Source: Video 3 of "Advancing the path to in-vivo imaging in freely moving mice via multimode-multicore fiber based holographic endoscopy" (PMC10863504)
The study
The authors test a thin optical fibre that combines a multimode guide with 61 hexagonally arranged corelets, as an endoscope for deep brain imaging in mice.

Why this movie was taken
It is part of the in vivo test in isoflurane-anaesthetised adult EAAT4 mice, in which a subset of cerebellar Purkinje cells express eGFP (a static label, not an activity sensor). The fibre is put into the cerebellum through a craniotomy, at depths up to about 3 mm. A focused 488 nm spot is raster scanned across the fibre face in the multimode regime; green is the collected fluorescence. The single round panel is the fibre's field of view, about 230 µm across; the imaging plane is set about 15 µm beyond the fibre tip. There is no scale bar or clock, and the frame interval is not stated.

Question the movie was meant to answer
What can be seen of the labelled tissue through this fibre in a living animal, and how does the view change over the recording?

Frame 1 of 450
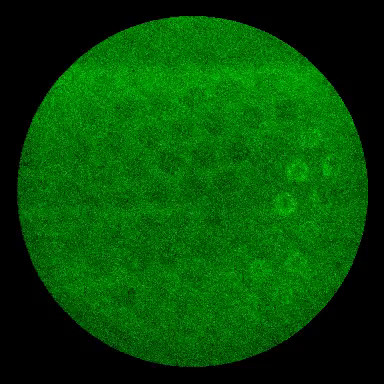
The tissue is cerebellar cortex, whose Purkinje cells carry the cortical output. Their somata form a single layer, dendrites fan through the molecular layer above, and axons run through the granular layer toward the deep nuclei. EAAT4 is a Purkinje glutamate transporter that takes up glutamate around their synapses; in other work its expression follows the zebrin stripes, high in zebrin-positive cells (PMC6331690). Here EAAT4 expression only marks a subset of these cells with eGFP, so brightness reports labelled cell material and how well the fibre sees it, not firing. The recording probes whether a thin fibre can pick out such cells in the living brain.

At the start, no dendritic tree or axon is resolved. A diffuse glow fills the field, probably mixing out-of-focus eGFP from dendrites and somata with tissue and fibre autofluorescence. A few rings on one side, about 15 µm across, could be labelled somata with dimmer centres, slightly small for Purkinje cells. However, the rings and the darker patches in the middle of the field are spaced roughly 23 µm apart, much as 61 hexagonally packed corelets would be, so they may be a fibre imprint. Structures that move with tissue would be cells; those that stay fixed would be fibre. This frame cannot establish the depth or layer.

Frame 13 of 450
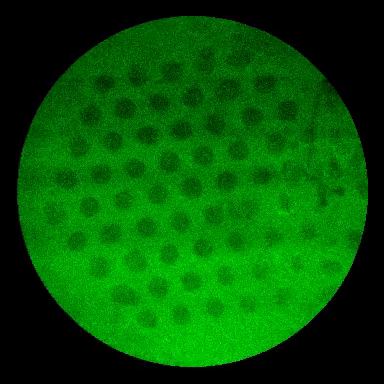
The fibre tip has probably just come close to, or entered, labelled cerebellar tissue. After several nearly unchanged frames, diffuse fluorescence rises abruptly and then climbs further over part of the field. That is far too fast for eGFP synthesis, so more labelled or autofluorescent tissue has likely come within reach of the excitation light. A change in laser power or detector gain could look similar. Rows scanned at different moments differ in brightness, so the signal was still varying within a single scan.

No Purkinje soma, dendrite or axon is resolved. The regular dark discs are the fibre's corelets, probably delivering less focused light to the tissue. The earlier rings sit on this same fixed lattice, so they were fibre features rather than somata, and the opening glow may have been mainly fibre background. The dark line and blotches at one side also stay put, favouring a facet defect over blood vessels.

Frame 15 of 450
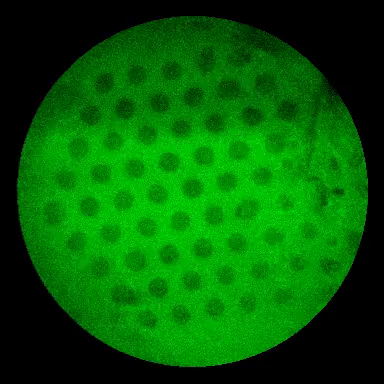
The tissue's coupling to the fibre tip is probably still unsteady, because the diffuse fluorescence differs from row to row and from one scan to the next. The middle of the field is now brightest, while the part that was brightest before has dimmed a little. The image also becomes less grainy, so the fibre is probably collecting more light overall; the display seems to be rescaled from scan to scan, so a modest local dimming need not mean less signal. Purkinje cells cannot gain and lose eGFP this fast, and the label does not report firing. Since the scan visits rows in sequence, a band of brightness can record a brief change in signal rather than a band of labelled cells. Tip approach, or breathing and pulse shifting the tissue, could bring more fluorescent material into reach for part of a scan; a fluctuation in laser power would look similar.

Darker patches along parts of the rim have also changed, perhaps from unlabelled tissue, blood or fluid at the tip, but one interval cannot identify them. The corelet lattice and side defect stay fixed. No soma, dendrite or axon is resolved, so insertion into labelled cortex remains unproven.

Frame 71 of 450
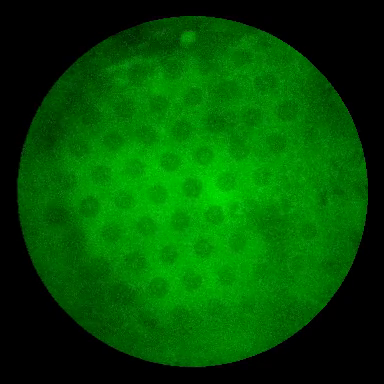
Tissue is now sliding across the fibre tip, the first good evidence that the fibre is imaging real structure. A dark curved band, a bright spot and mottled fluorescence first come into view and hold still, then move together toward the rim in even jumps of about 10 µm, one every three scans or so from about frame 46, with no movement between. A diffuse bright patch shifts from the opposite edge to near the centre. The corelet lattice stays put, so this is tissue displacement rather than a power change. Such even, separate jumps suggest that the fibre or the animal is being driven in steps, along a direction tilted to the fibre axis; in related set-ups the probe stays fixed and stepper motors move the animal (PMC10798506). Breathing would move the tissue back and forth, with no net slide.

The band, roughly 25 µm wide, is probably a small blood vessel: blood carries no eGFP, and haemoglobin absorbs both excitation and emission. An unlabelled gap between cells or a fold could look similar. Mottled fluorescence with short strands borders it, perhaps Purkinje dendrites. The compact spot, about 10 µm across, could be a thick dendrite or part of a soma, but is small for a whole Purkinje cell body.

The dark line I took for a facet defect has vanished, so it was probably debris or fluid.

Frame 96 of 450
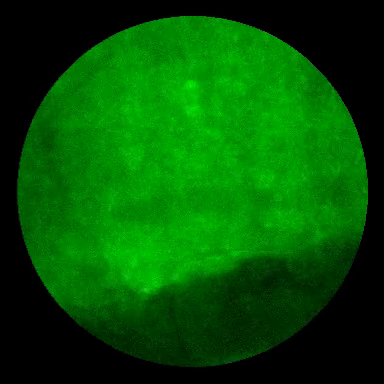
The labelled cortex keeps shifting the same way across the fibre tip in jumps of about 10 µm, now exposing a sharp border with tissue or space that has little eGFP. The earlier spot and curved dark band leave first; then a dark region enters from the opposite rim, and a bright point on its edge travels about 40 µm. A pair of spots inside the bright tissue lags by one jump in the last scan. The cause is probably timing rather than stretching: rows are scanned one after another, and a jump in mid-scan reaches only the rows scanned later.

The border could separate Purkinje dendrites in the molecular layer from the granular layer, where they are absent, but no row of Purkinje somata marks it. A fissure, large vessel or blood-filled gap remains possible. The paired spots, about 17 µm apart, may be dendrites or parts of one soma.

The corelet imprint fades almost completely as mottled texture emerges, probably because labelled tissue has reached the focal plane; the tip has probably come up to the tissue during this stretch. The imprint therefore depends on tissue position, not just on poorer focusing through the corelets as I suggested earlier.

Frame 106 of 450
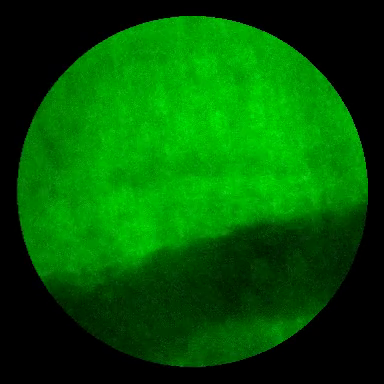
The labelled cortex keeps moving past the fibre, bringing into view a second bright region beyond the dark one. The dark area is therefore a band about 55 µm wide flanked by fluorescent tissue on both sides. This weakens my simple reading of a molecular-to-granular layer border. A fissure between two folia, where labelled Purkinje dendrites lie on either side, fits better. So does a large vessel: in Video 2, a similar recording, dark bands crossing labelled tissue branch as vessels do, although this one shows no branch. A blood-filled insertion track or an unlabelled strip remains possible.

The near border shifts about 20–25 µm, in two jumps of 10–12 µm separated by a complete pause, and a fainter dark strip within the labelled tissue shifts almost equally. Here the cortex is thus mainly moving as a block. The jumps keep the size they had before the border appeared, which fits a fibre or animal driven in steps better than tissue that sticks and slips. Pale rings inside the dark band stay fixed during the second jump, so they are probably corelet imprint, not cells. No Purkinje soma or dendrite is clearly resolved.

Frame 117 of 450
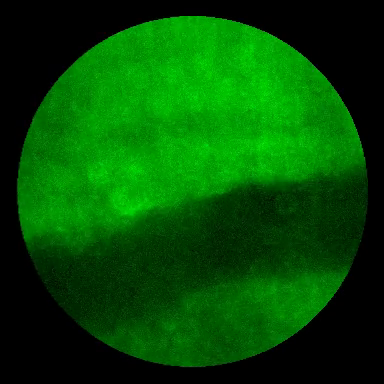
The labelled cortex slides another 25 µm or so past the fibre, exposing more of the fluorescent tissue beyond the dark band. It holds still, jumps about 10–11 µm, pauses, then jumps again by 10–12 µm. These steps match the earlier ones in size and come four scans apart, so the fibre or animal is probably being driven in steps; stick and slip at the tip would be expected to vary more. Both sides of the band and the faint strip in the near tissue move almost equally, so the two sides are mechanically coupled and the band is neither opening nor being squeezed shut.

With more of the far side visible, the band has roughly parallel margins. A vessel about 55 µm wide, whose blood would be unlabelled and absorb light, now seems as plausible as a fissure; a vessel lying in a fissure would also fit. The far tissue is dimmer and its margin softer, perhaps because it lies off the focal plane or has less label.

A bright spot on the near margin travels with the tissue and now looks rounder. It could be a Purkinje soma or thick dendrite, though corelet imprint may shape it. Pale rings in the band again ignore the first jump, supporting a fibre origin.

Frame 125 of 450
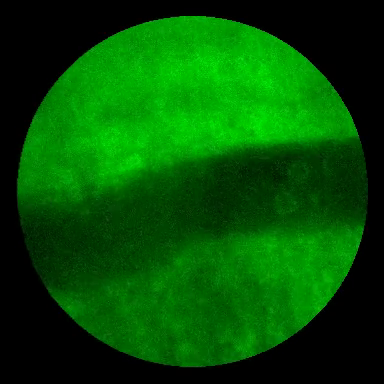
The cortex moves past the fibre in two more steps of about 10–13 µm, holding nearly still between them. The first carries both margins and the faint strip in the near tissue together. In the last scan the far tissue shifts 12 µm and the near margin about 10 µm, while the nearest tissue has not yet moved, so the dark band looks a little narrower. This need not be squeezing. Rows are scanned in sequence from the near side to the far side, and earlier jumps also reached the nearest tissue one scan late, so a jump in mid-scan explains the difference. Slow creep of 1–2 µm per scan now follows the jumps; before, the tissue stood still between them. The tip may therefore be starting to drag on soft tissue.

The far tissue shows more mottling and short streaks, possibly Purkinje dendrites, but no branching tree. The bright near-margin spot lost its rounded form during the shift, weakening the soma reading. A ring inside the band stayed fixed through both jumps, again marking it as fibre.

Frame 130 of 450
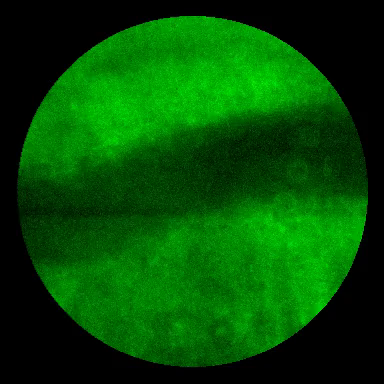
The cortex slides roughly another 16–22 µm past the fibre, pausing between jumps, and the dark band stays about as wide as before. Both margins and the faint strip in the near tissue end up displaced by similar amounts, so the block of tissue is moving together.

The order of motion fits scan timing. The near margin and strip complete the earlier jump in the first scan, the tissue then rests, the far margin jumps by about 12 µm, and the near margin follows by about 13 µm one scan later. With rows scanned from near side to far, a jump in mid-scan reaches the far rows first, so brief changes in the band's width say nothing about its stiffness. The step again has the size of those before it, as stepwise driving of the fibre or animal would give.

A fissure or a large vessel still fits. In the far tissue, small bright spots seem to travel with the margin and could be parts of Purkinje cells, but no soma or dendritic tree is resolved. Labelled tissue slides over a ring that stays fixed, again showing it belongs to the fibre.

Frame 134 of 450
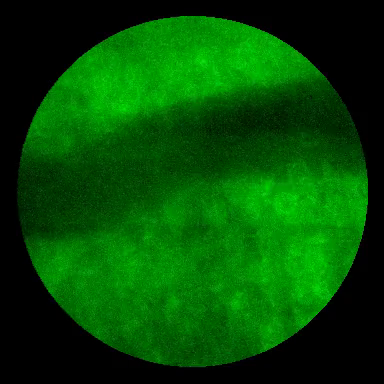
The cortex moves another 15–17 µm past the fibre, essentially in one step of 12–14 µm with slow creep around it. It barely moves at first, then the far margin jumps with the tissue behind it, and the near margin catches up one scan later. The dark band ends about as wide as it began, so the tissue is again moving as a block. During the jump, the near margin briefly flattens along a scan row, with tissue on the far side displaced and tissue on the near side not. This strengthens the idea that scan timing, not squeezing, caused the temporary narrowing.

In the far tissue, two bright spots about 40 µm apart travel with the margin and keep their spacing, so they are real labelled structures. They could be Purkinje dendrites or parts of somata, but no outline settles it. A conspicuous soma-sized ring just inside the far margin stays fixed as labelled tissue slides behind it, so it is corelet imprint.

The band's identity, fissure or large vessel, remains open.

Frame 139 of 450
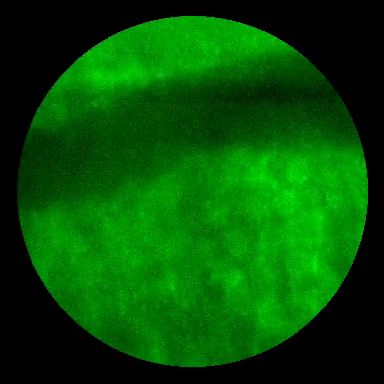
The cortex moves about another 15 µm past the fibre in one step, then almost rests. The tissue is nearly still at first, then the far margin and the labelled tissue behind it jump by 10–12 µm. The near margin catches up one scan later, and the dark band ends about as wide as it began. The far margin is cut flat along a scan row during the jump, again favouring scan timing over squeezing.

The far tissue now fills more than half the field. Its short bright strands run roughly across the band's margin and persist when the tissue is at rest, so they are not motion smear. Purkinje dendrites climbing toward the pial surface would run this way if the band is a fissure. A large vessel at or near the surface fits at least as well, since vessels cross the labelled tissue in the same way in Video 2, and no dendritic tree or soma is resolved.

A fixed, faint ring brightens as labelled tissue slides behind it, so corelet imprint can mimic a cell body appearing.

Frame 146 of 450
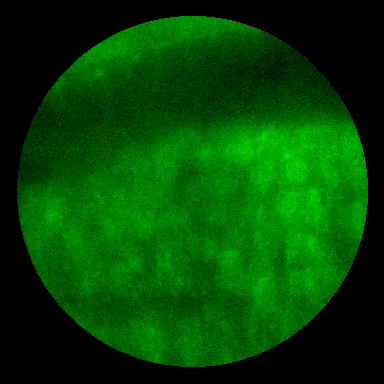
The labelled cortex moves about another 15 µm past the fibre. For the first few scans both margins only creep by a few µm; then a single jump carries the far tissue about 10 µm, with the nearest tissue moving part of the way and completing it a scan later. Slow creep follows before the tissue settles. A fast step that tails off into creep is what soft, viscous tissue would do after a sudden push. The band itself shows no lasting narrowing.

About 150 µm of far tissue is now visible, with short strands and dark gaps running across the band's margin but no row of Purkinje somata. In other work the mouse molecular layer is roughly 150–200 µm thick, so this could all be dendrites of labelled Purkinje cells, the gaps being unlabelled cells or capillaries. That would fit a fissure, but a large vessel remains as likely.

With the tissue at rest, a dark stripe crosses the band and is gone a scan later, while another appears deep in the far tissue. Both follow scan rows, so they are probably brief signal losses, perhaps from pulse, breathing or fibre movement, rather than vessels.

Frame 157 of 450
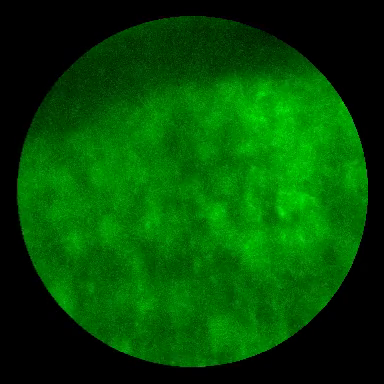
The labelled cortex slides about 25 µm further past the fibre, carrying the near tissue out of view and leaving mainly tissue beyond the dark band. It barely moves at first, jumps about 10 µm, creeps 1–2 µm per scan, then jumps again by a similar amount. The repeated step size suggests a driven advance of the fibre or animal, and the creep between steps suggests tissue slowly yielding around the tip. Margin and deeper patches shift by broadly similar amounts, so most of this tissue still moves as a block.

About 185 µm of far tissue is now exposed without a clear row of Purkinje somata. If the band is a fissure, this depth nears the usual full thickness of the molecular layer, so a soma row should soon appear unless the plane is oblique; its continued absence would weaken that reading. Deeper tissue is dimmer and patchier, but no patch has a convincing soma outline.

A compact spot about 5 µm wide sharpens near the margin after the first jump, then cannot be confidently followed through the second. It may be a labelled dendrite passing through focus, though local fibre focusing could also brighten it.

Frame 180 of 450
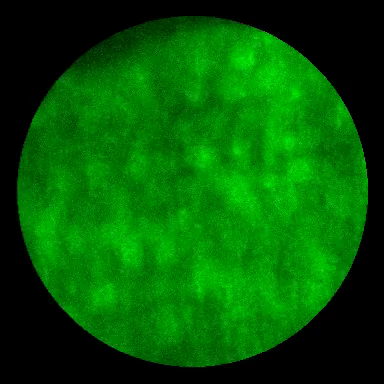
The cortex moves another 30–35 µm past the fibre in two jumps, each about 10 µm, with slow creep between and after them. The margin and labelled patches well behind it shift by similar amounts, so the tissue is still being displaced largely as a block. The dark band survives only as a sliver at the rim. The jumps now come less often, but keep their size.

Roughly 210–220 µm of far tissue has now been exposed without a recognisable row of Purkinje somata. As I anticipated, this weakens the simple reading of a fissure with the molecular layer cut straight across; an oblique plane, or tissue dragged by the tip, could still hide the row. Fine strands deep in this tissue run across the margin and may be Purkinje dendrites. The deep tissue, dim earlier, brightens as it moves inward, so that dimness was probably partly poor focus or collection.

One round, soma-sized patch stays fixed through the second jump, so it is probably corelet imprint. A nearby bright patch travels with the cortex and must be labelled tissue, but its outline does not identify a soma.

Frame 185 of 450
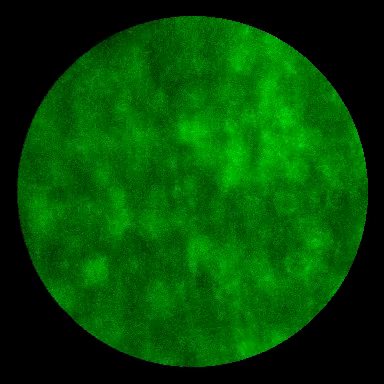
The labelled cortex moves another 15 µm or so past the fibre in one main step, carrying the last sliver of the dark band out of view. It holds almost still first, then the deeper tissue jumps about 10–12 µm while the margin completes the move a scan later, and all of it creeps a few µm more. This repeats the scan-timing pattern and argues against stretching. The glow also changes before the jump, which displacement cannot explain; excitation, collection or display scaling probably varied.

One compact patch, about 15 µm wide, travels with the cortex and stands out more clearly afterwards. It must be labelled tissue, perhaps a Purkinje soma or clustered dendrites. Two neighbouring rounded patches, about 21 µm apart, shift together but lose their outlines, so corelet imprint probably helped shape them; they are not convincing somata. A faint ring stays fixed through the jump, again fitting a corelet. Still no soma row emerges, leaving the cortical layer and the band's identity unresolved.

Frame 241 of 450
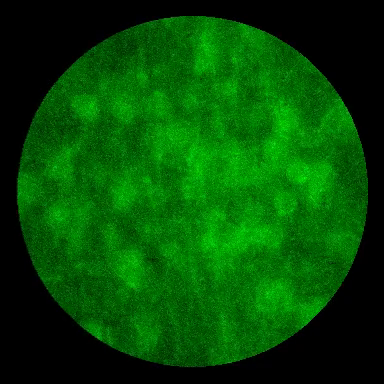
The labelled cortex keeps sliding past the fibre, by about 70 µm in the same overall direction with a slight sideways drift. It moves in four jumps of about 7–10 µm, and between them creeps by roughly 1 µm per scan, sometimes pausing altogether. The jumps are now smaller and further apart than when the dark band was crossing, while creep carries more of the motion, as if the tissue gives way slowly around a tip pushed forward in steps.

Two patches about 15–18 µm wide and 24 µm apart can be followed throughout, keeping their spacing as they cross several corelets. They must be labelled tissue, and now look like the best candidates yet for Purkinje somata. They lie roughly 150 µm beyond the dark band's margin, near where a fissure reading would place the soma layer. However, similar patches are scattered deeper, so an oblique cut or clustered dendrites remain possible; no outline or attached dendrite settles it. The earlier compact patch also travels with the tissue but changes shape.

The clearest soma-like discs, about 22 µm apart, stay fixed and brighten as tissue passes, so they are corelets. Crisp roundness is therefore a poorer guide to cells here than movement.

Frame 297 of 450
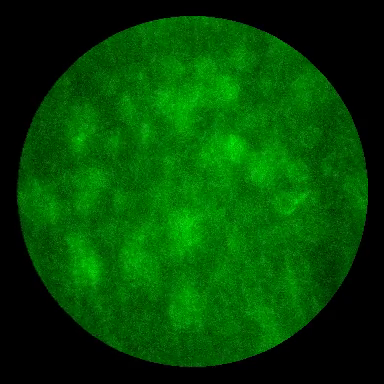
The labelled cortex slides roughly another 95 µm past the fibre, drifting more to the side than before. Over a third of this comes early, in two close jumps of about 10 µm that each tail off into creep. Four more jumps of about 6–9 µm follow, spread over the rest of the interval, with slow creep between them. Patches well apart shift by similar amounts, so the cortex still moves largely as a block.

Several diffuse patches about 20–25 µm wide now travel with the tissue, scattered across the field at irregular spacing. That size suits blurred Purkinje somata, and scattering rather than a row would be expected if the plane grazes the single soma layer obliquely. This favours an oblique cut, though out-of-focus dendritic clumps remain possible, since none shows an outline or a primary dendrite.

A compact bright spot moves in with the tissue and becomes a thin, oblique strand about 15–18 µm long. This is the best candidate yet for a Purkinje dendrite or axon segment. Part of its hooked shape comes from a fixed corelet ring, which looked like a crisp soma earlier when a moving patch passed behind it.

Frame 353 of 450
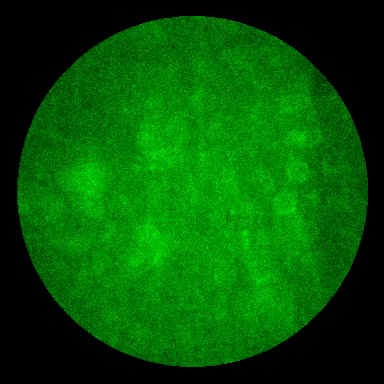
The labelled cortex slides another 40–50 µm past the fibre, stops, and then begins to slide back. The forward motion comes in jumps that shrink from about 8 µm to a few µm by around frame 329. The tissue then stands nearly still for about 20 frames, so the advance has probably ended. From about frame 349 patches across most of the field shift a few µm the opposite way. Simple elastic recoil should start as soon as pushing ends and then slow; a reversal that begins after a pause may instead mean that the fibre is being withdrawn or the animal moved.

Several travelling patches, roughly 20 µm wide, now taper toward tissue exposed earlier. One shows a thin process about 20 µm long while the tissue is nearly still, so motion smear is unlikely. It is the best candidate yet for a Purkinje soma with its primary dendrite; the shared taper fits a molecular layer on that side. The process then blurs out, leaving this unproven. The bright oblique strand I favoured earlier turned into a round spot over a corelet, weakening that reading.

Few distinct patches follow, and contrast falls. The plane may be entering granular layer, which lacks Purkinje somata, but poorer focusing or out-of-focus eGFP could look the same. Crisp rings stay fixed, as corelets do.

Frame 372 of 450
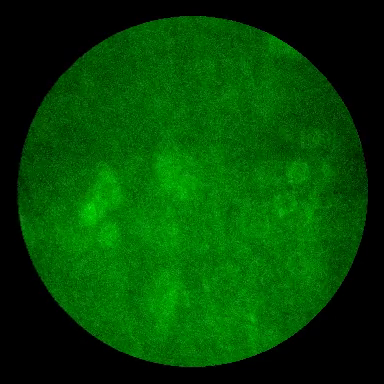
The labelled cortex is now sliding back across the fibre, the reverse of the direction it has followed so far. The motion is a continuous creep of 1–2 µm per scan, without the earlier sharp jumps. It is uneven: a patch near one rim moves back about 15 µm, the central patch about 20 µm, and a patch on the side from which tissue used to enter about 35 µm. The last two end roughly 14 µm further apart, so the tissue is deforming, not just shifting. The tip is probably being withdrawn, or the cortex is recoiling around it; Video 2 shows a similar reversal after its advance.

One patch has sharpened into an elongated body about 17 by 26 µm, with a compact bright spot at one end. Both parts travel with the cortex, and their size suits a Purkinje soma with the base of a process. However, the spot points away from the tissue exposed earlier, the side on which I placed the molecular layer, so a primary dendrite is not the obvious reading; two overlapping cells would also fit. The corelets may still shape its outline. A rounder, corelet-sized disc beside it also drifts, so it contains labelled tissue even if a corelet rounds it.

The tissue coming in is tissue on the side that had already passed, perhaps at another depth. Its dimness therefore says little about the granular layer.

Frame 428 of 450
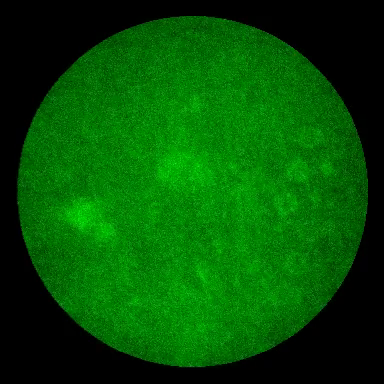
The labelled cortex finishes its backward slide and then shifts unevenly. At first, patches across the field still creep the reverse way by about 6–15 µm, slowing to a halt by about frame 390. The reverse slide has brought a labelled patch in at the rim where tissue used to leave; it stays for some time. Around frames 408–416 the tissue moves again in its original direction by about 5–9 µm. The rim patch leaves, while the patch at the opposite side, which had reached the rim, blurs out there. The bright patch and the disc beside it make this move together, confirming that the disc contains labelled tissue, and afterwards creep slightly back. Such to-and-fro motion fits tissue settling around the tip, or a small adjustment of fibre or animal.

My soma candidate has weakened: its elongated body shrinks and disappears, while the compact spot broadens to roughly 15–20 µm. The spot may itself be a Purkinje soma coming into focus, with the vanished part a dendrite or neighbouring cell. The central patch becomes two lobes about 18 µm apart, probably through a new plane or corelet imprint. Contrast stays low, and little new tissue enters, so the granular-layer reading gains no support.

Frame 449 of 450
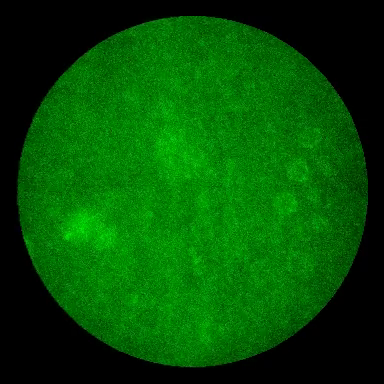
The labelled cortex no longer slides as a block but keeps deforming slowly around the nearly stationary tip. The bright patch near the rim creeps about 7 µm one way while the central patch drifts about 7 µm the opposite way, so they end several µm further apart, with no sudden jump. A whole-field shift or a scan-timing jump would not produce this; tissue relaxing or spreading around the tip probably does, though an oblique change of plane could contribute.

The disc beside the bright patch moves less and blurs into it, so they could be two Purkinje somata or parts of one cell. The central patch dims, and its two lobes merge into an elongated patch, leaving it a poor soma candidate. A short strand, about 10–13 µm long, shifts a few µm and fades; it may be a dendrite or axon fragment. The crisp rings stay fixed, as corelets do.

The recording ends with moving labelled tissue established, but no individual Purkinje cell or cortical layer securely identified.

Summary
Purkinje cells carry the output of the cerebellar cortex; in this EAAT4 line a subset contain eGFP, so brightness reports labelled material and optical coupling, not firing. Times are frame numbers because the interval is unknown; the display appears rescaled, so brightness cannot be compared closely between frames. At frame 1 the field shows diffuse glow and the fibre's corelet pattern. Fluorescence rises abruptly around frames 10–13, probably as the tip nears labelled tissue. Structure comes into view by about frame 36 and starts to move at about 46; the corelet imprint fades by 96 as tissue reaches the focal plane.

From about frames 80 to 185, an unlabelled band roughly 55 µm wide crosses the view, with fluorescent cortex on both sides. The cortex moves mostly as a block in even jumps of about 10 µm, at first with no movement between them and later with slow creep. The far tissue first shows short strands (139), possibly Purkinje dendrites, then scattered 15–25 µm patches (241–297), possibly somata. In total the cortex slides more than 400 µm. The slide stops by about 335, reverses from about 349 to 390 by roughly 20–50 µm, unevenly, and steps slightly forward near 408–416. At the end labelled patches drift in opposite directions, so the tissue is probably relaxing or spreading around the tip.

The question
The movie answers this partly. Through the fibre one can see labelled cortical tissue, a sharply bounded unlabelled band (106, 139), strand-like texture (139) and cell-sized patches (241). These structures move while the corelet rings stay fixed, so they belong to the tissue. The view changes from diffuse glow, to bright tissue interrupted by the band, to sparser patches, and finally to low-contrast glow with a bright patch near the rim (449).

The movie does not securely resolve a Purkinje soma with its dendrite, a soma row or a cortical layer. Rings resembling cells recur in the same places at 1 and 449, so they are fibre features. Depth cannot be read from the movie, and the slide is sideways displacement, not depth.

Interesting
1. *The dark band (80–185).* Its roughly parallel margins and labelled tissue on both sides suggest a large vessel or a fissure between folia. It appears as the tissue first comes into focus, and branching vessels appear at the same stage in Video 2, so I slightly favour a surface vessel, with low confidence; no branch is seen here. An intravascular dye in a second channel, then histology of the fibre track, would separate them.

2. *Strands giving way to patches (139 to 241–297).* The plane may pass from dendrites in the molecular layer into an obliquely cut Purkinje soma layer. Confidence is low to moderate, because focus also changes and no soma row appears. Depth-logged insertion, with calbindin staining of the track, would test it; zebrin staining would show whether brightness differences follow cortical stripes.

3. *Even jumps, then a reversal (46–329, 349–416).* The jumps keep nearly the same size for a long stretch and match those of Video 2 in size and direction, so they probably come from driving the fibre or animal in steps along a tilted path, rather than from stick and slip. Creep after the later jumps and the uneven reversal suggest soft tissue dragged by the tip. I am confident about the steps and the reversal, less so about their cause: the reversal starts after a pause, so withdrawal is as likely as recoil. Synchronised motor position, force, breathing and pulse records would test it, and glial or cell-death markers could show whether the movement injures cells.

